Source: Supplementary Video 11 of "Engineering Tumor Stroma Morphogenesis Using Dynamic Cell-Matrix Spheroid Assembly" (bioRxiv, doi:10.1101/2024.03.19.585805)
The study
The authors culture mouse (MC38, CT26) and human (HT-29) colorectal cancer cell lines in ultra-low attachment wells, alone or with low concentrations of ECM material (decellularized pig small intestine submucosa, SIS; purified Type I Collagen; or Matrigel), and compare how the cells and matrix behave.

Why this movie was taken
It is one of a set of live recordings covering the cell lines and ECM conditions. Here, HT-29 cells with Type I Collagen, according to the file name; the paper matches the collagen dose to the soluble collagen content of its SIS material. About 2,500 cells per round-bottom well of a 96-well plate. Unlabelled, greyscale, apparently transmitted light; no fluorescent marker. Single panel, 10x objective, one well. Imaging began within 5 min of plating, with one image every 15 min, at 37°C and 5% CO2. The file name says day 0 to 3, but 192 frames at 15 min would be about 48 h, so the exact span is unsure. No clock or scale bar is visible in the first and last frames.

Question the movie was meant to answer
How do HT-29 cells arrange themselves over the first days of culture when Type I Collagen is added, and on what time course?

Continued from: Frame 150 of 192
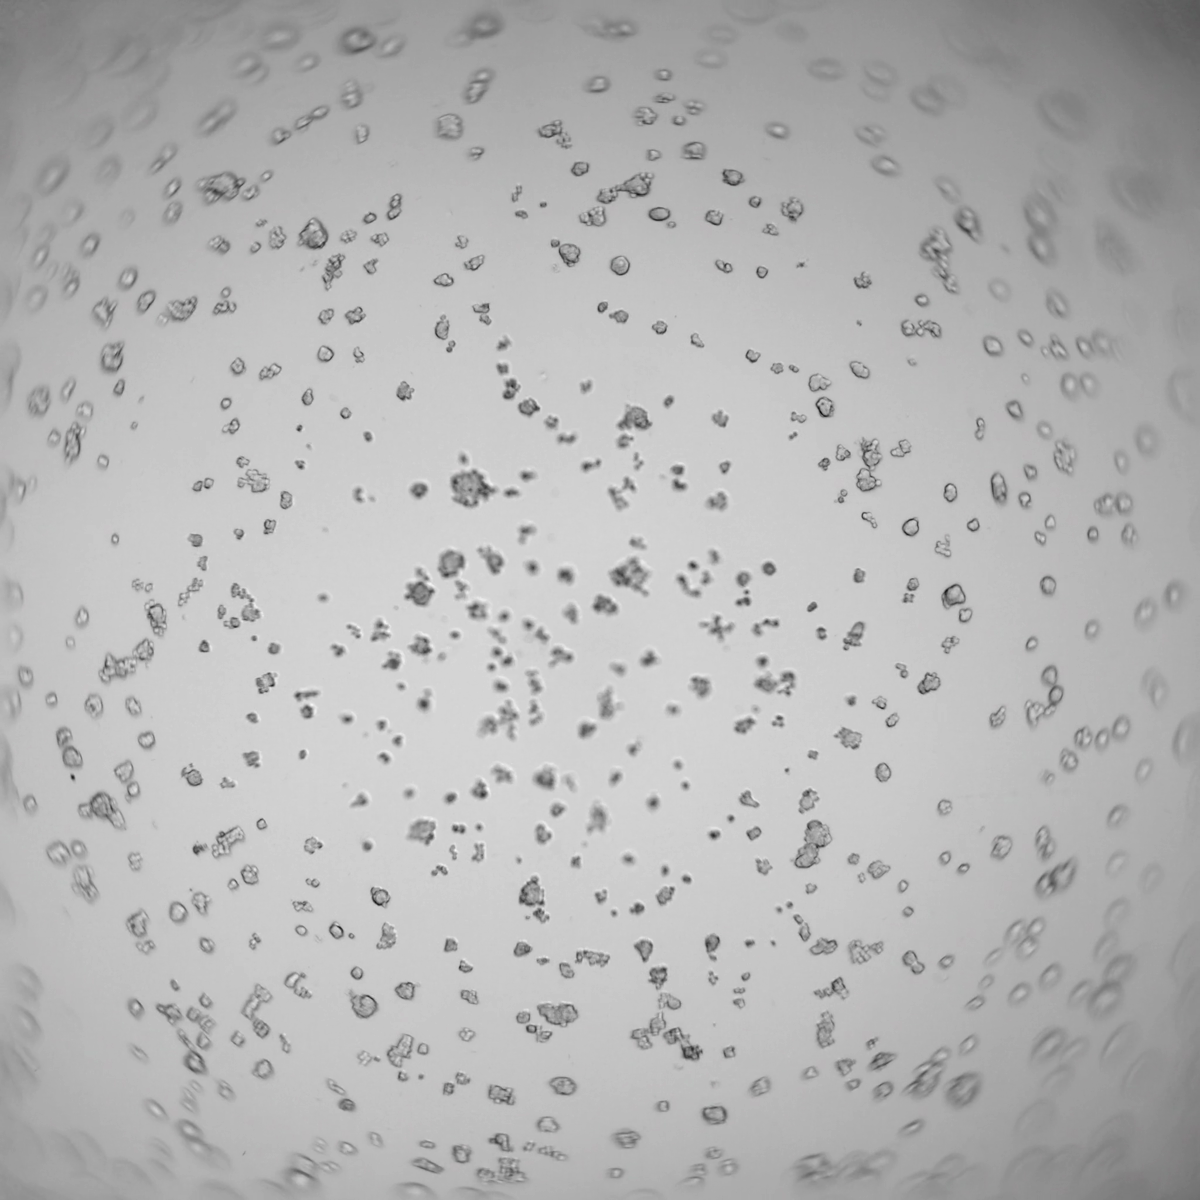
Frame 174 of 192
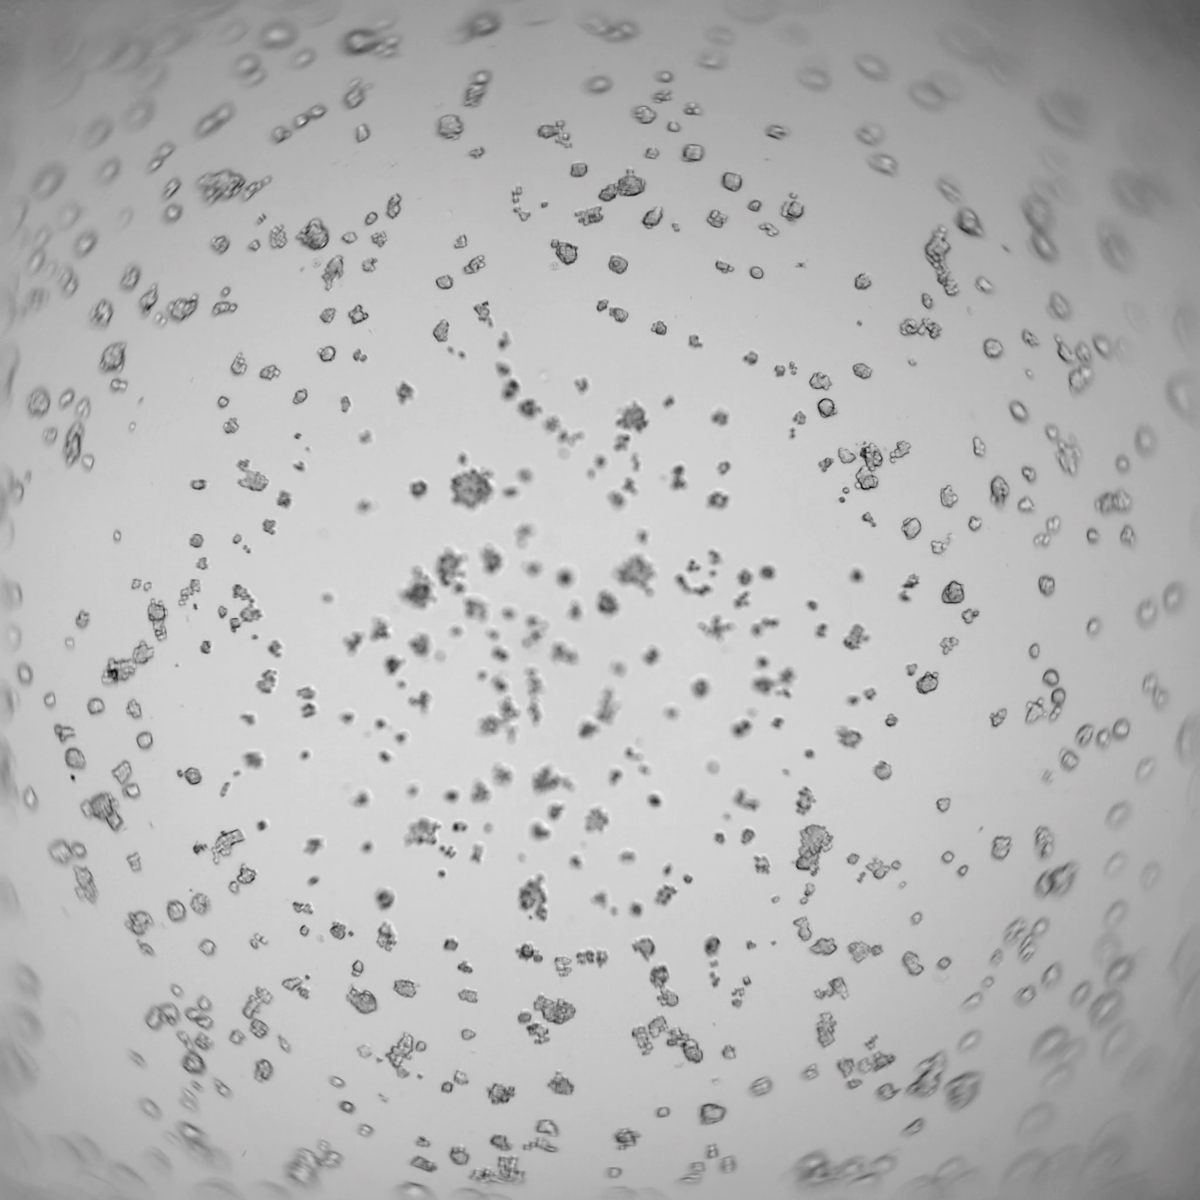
Between about 37 and 43 hours, the HT-29 aggregates mainly remodel internally and grow instead of gathering more of the population. The two-lobed body below and to one side of the base progressively loses its waist, becoming one broad, irregular mass. E-cadherin contacts have therefore probably lasted long enough for its cells to rearrange across the former interface, even though cortical tension has not rounded the whole. A lumpy clump on the opposite side of the base rounds early in the interval and stays compact, and the long clump high on one wall draws into a more continuous body.

Other clusters roughen: one next to the main mass above the centre, and several on the lower wall, go from smooth to knobbly. An isolated small round body also becomes lobed with no neighbour joining it, so cells added by division probably account for some of this; local loosening could account for the rest.

Cross-shaped and beaded groups near the base persist, and spacing hardly changes. After almost two days, collagen has produced no visible population-wide contraction, though invisible fibrils could still restrain clusters. The base's final darkening is defocus, not evidence of death.

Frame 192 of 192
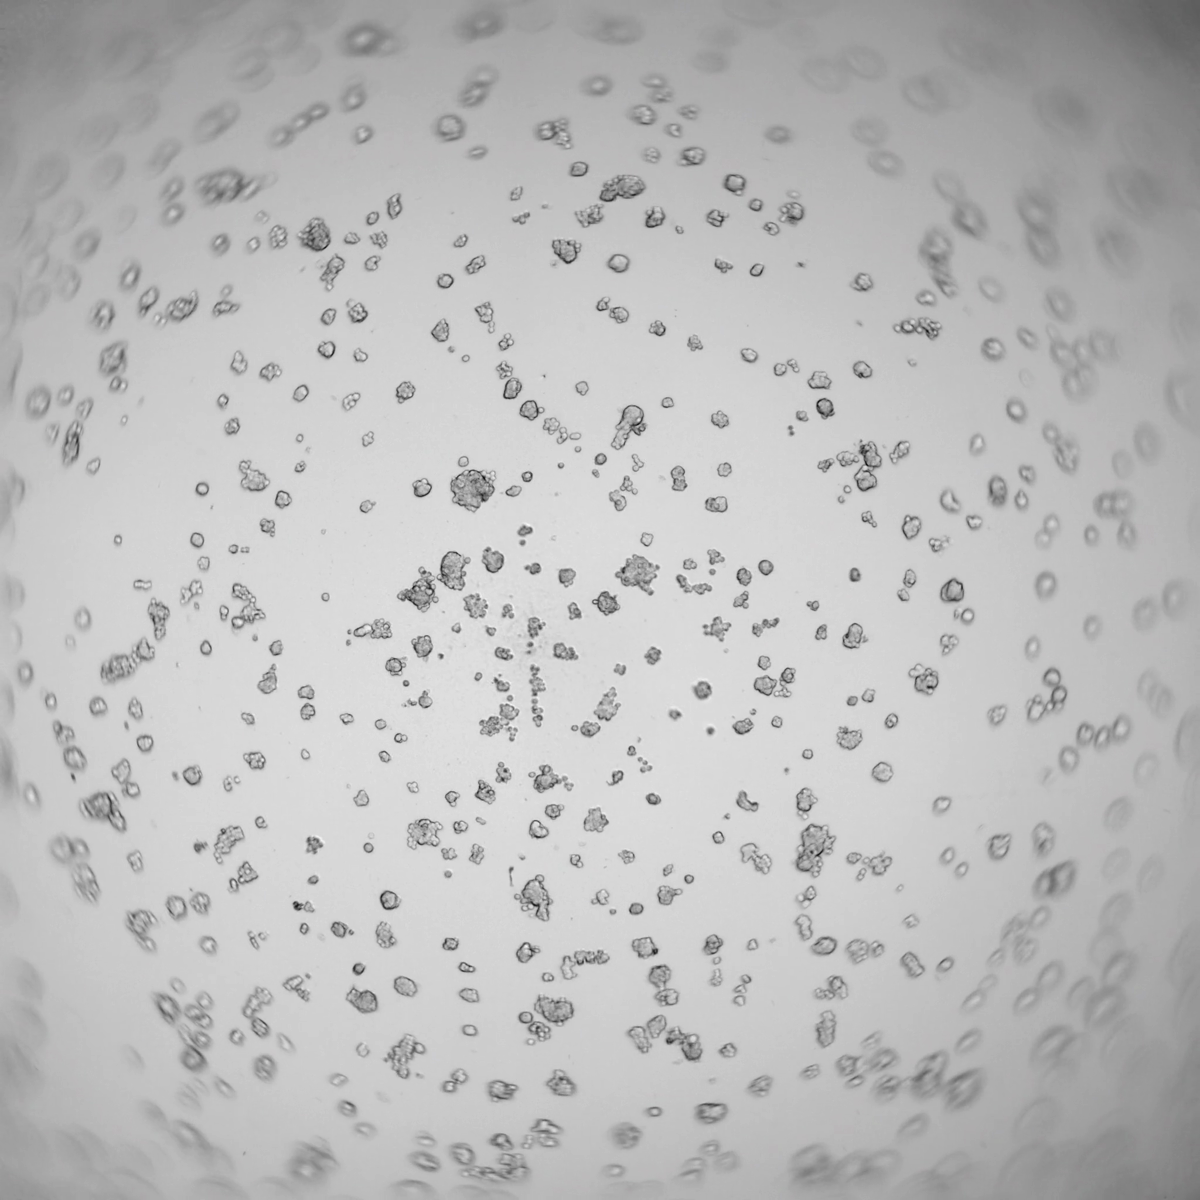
By about 48 hours, the HT-29 cells have formed many separate aggregates across the bowl, not one spheroid, and the last four and a half hours bring only local fusion. Beside the main mass above the centre, a knobbly cluster draws in the small cells below it, becoming an elongated body with a smooth upper end. High on the upper wall, a round clump and its smaller neighbour join into one continuous oval. Both fit E-cadherin contacts tightening under actomyosin tension once neighbours meet.

The broad mass that lost its waist stays irregular, and the main mass keeps small round cells at its edge, so compaction remains incomplete. The base, back in focus, shows intact cells in persistent beaded and cross-shaped groups. Fine specks there could be cell debris or collagen particles.

Spacing barely changes, so no population-wide contraction occurs within this recording. In the study's collagen-free HT-29 well the cells slide together within about 30 minutes and form one compact spheroid within about a day. Weak adhesion or a slope too gentle is therefore a poor explanation for the scatter here; collagen probably stops the cells from meeting, although only one well of each is shown.

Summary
HT-29 cells denied a surface to grip settled as dispersed, round singles and small groups, stayed where they landed, and built many separate aggregates by dividing in place and joining close neighbours. Cells kept landing near the bowl's base for about the first two hours, with no inward drift. Until about 4 h, clumps formed and reopened, so adhesion was still weak. Between about 5 and 16 h, roughly four in five of some 30 isolated cells that could be followed divided into attached pairs; many pairs became threes or fours from about 16 to 25 h. A lone cell burst at about 12 h. By 16 h some clusters had clearly compacted, probably because E-cadherin junctions strengthened and actomyosin tension flattened cells together. Later, neighbours merged slowly: one pair touching by 33 h stayed two-lobed at 37 h and lost its waist by 43 h. Tension probably also split a chain by 25 h, and some smooth clusters became knobbly again. From 4 to 48 h, separate bodies in view fell from about 350 to 215 while the area they covered nearly doubled. No collagen fibres or population-wide contraction were visible.

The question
With collagen added, HT-29 cells arrange themselves as many scattered, unevenly compacted aggregates, with no single spheroid by about 48 h. Frames 1–17 (0–4 h) show loose, reversible contacts; frames 17–65 (4–16 h) show division into pairs and then clear compaction; frames 65–192 (16–48 h) show further growth, local fusion and remodelling with spacing largely kept. In the study's collagen-free HT-29 well, cells collect centrally within about 30 min and form one spheroid within about a day. Collagen therefore probably blocks the initial collection, not the cells' ability to adhere. One well of each is shown and the matrix is invisible, so how it does so is open. If the recording really reached day 3, all times stretch by half.

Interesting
1. Many aggregates are small clones: single cells become pairs, then fours, with no neighbour arriving. Sure for isolated cells, less so for larger masses. Mixing two fluorescently labelled populations would separate clonal from mixed clusters.

2. Followed pairs divide again after about 8–13 h at 15 min per frame, yet HT-29 cells elsewhere cycle in about 24–30 h [PMC5427267]. A 72 h span (22.5 min per frame) would give about 13–20 h, which fits better and supports the file name. Moderately sure, because first daughters and fast cells are favoured; the acquisition log would settle it.

3. Restraint depends on the cells or the well. HT-29 with SIS also starts scattered but later draws into larger masses, whereas CT26 and MC38 with collagen gather centrally within 30 min. Sure of the patterns, unsure whether integrin binding, gel state or timing explains them. Reflection imaging of collagen, embedded beads, integrin α2β1 blockade, collagenase and replicate wells would test this.

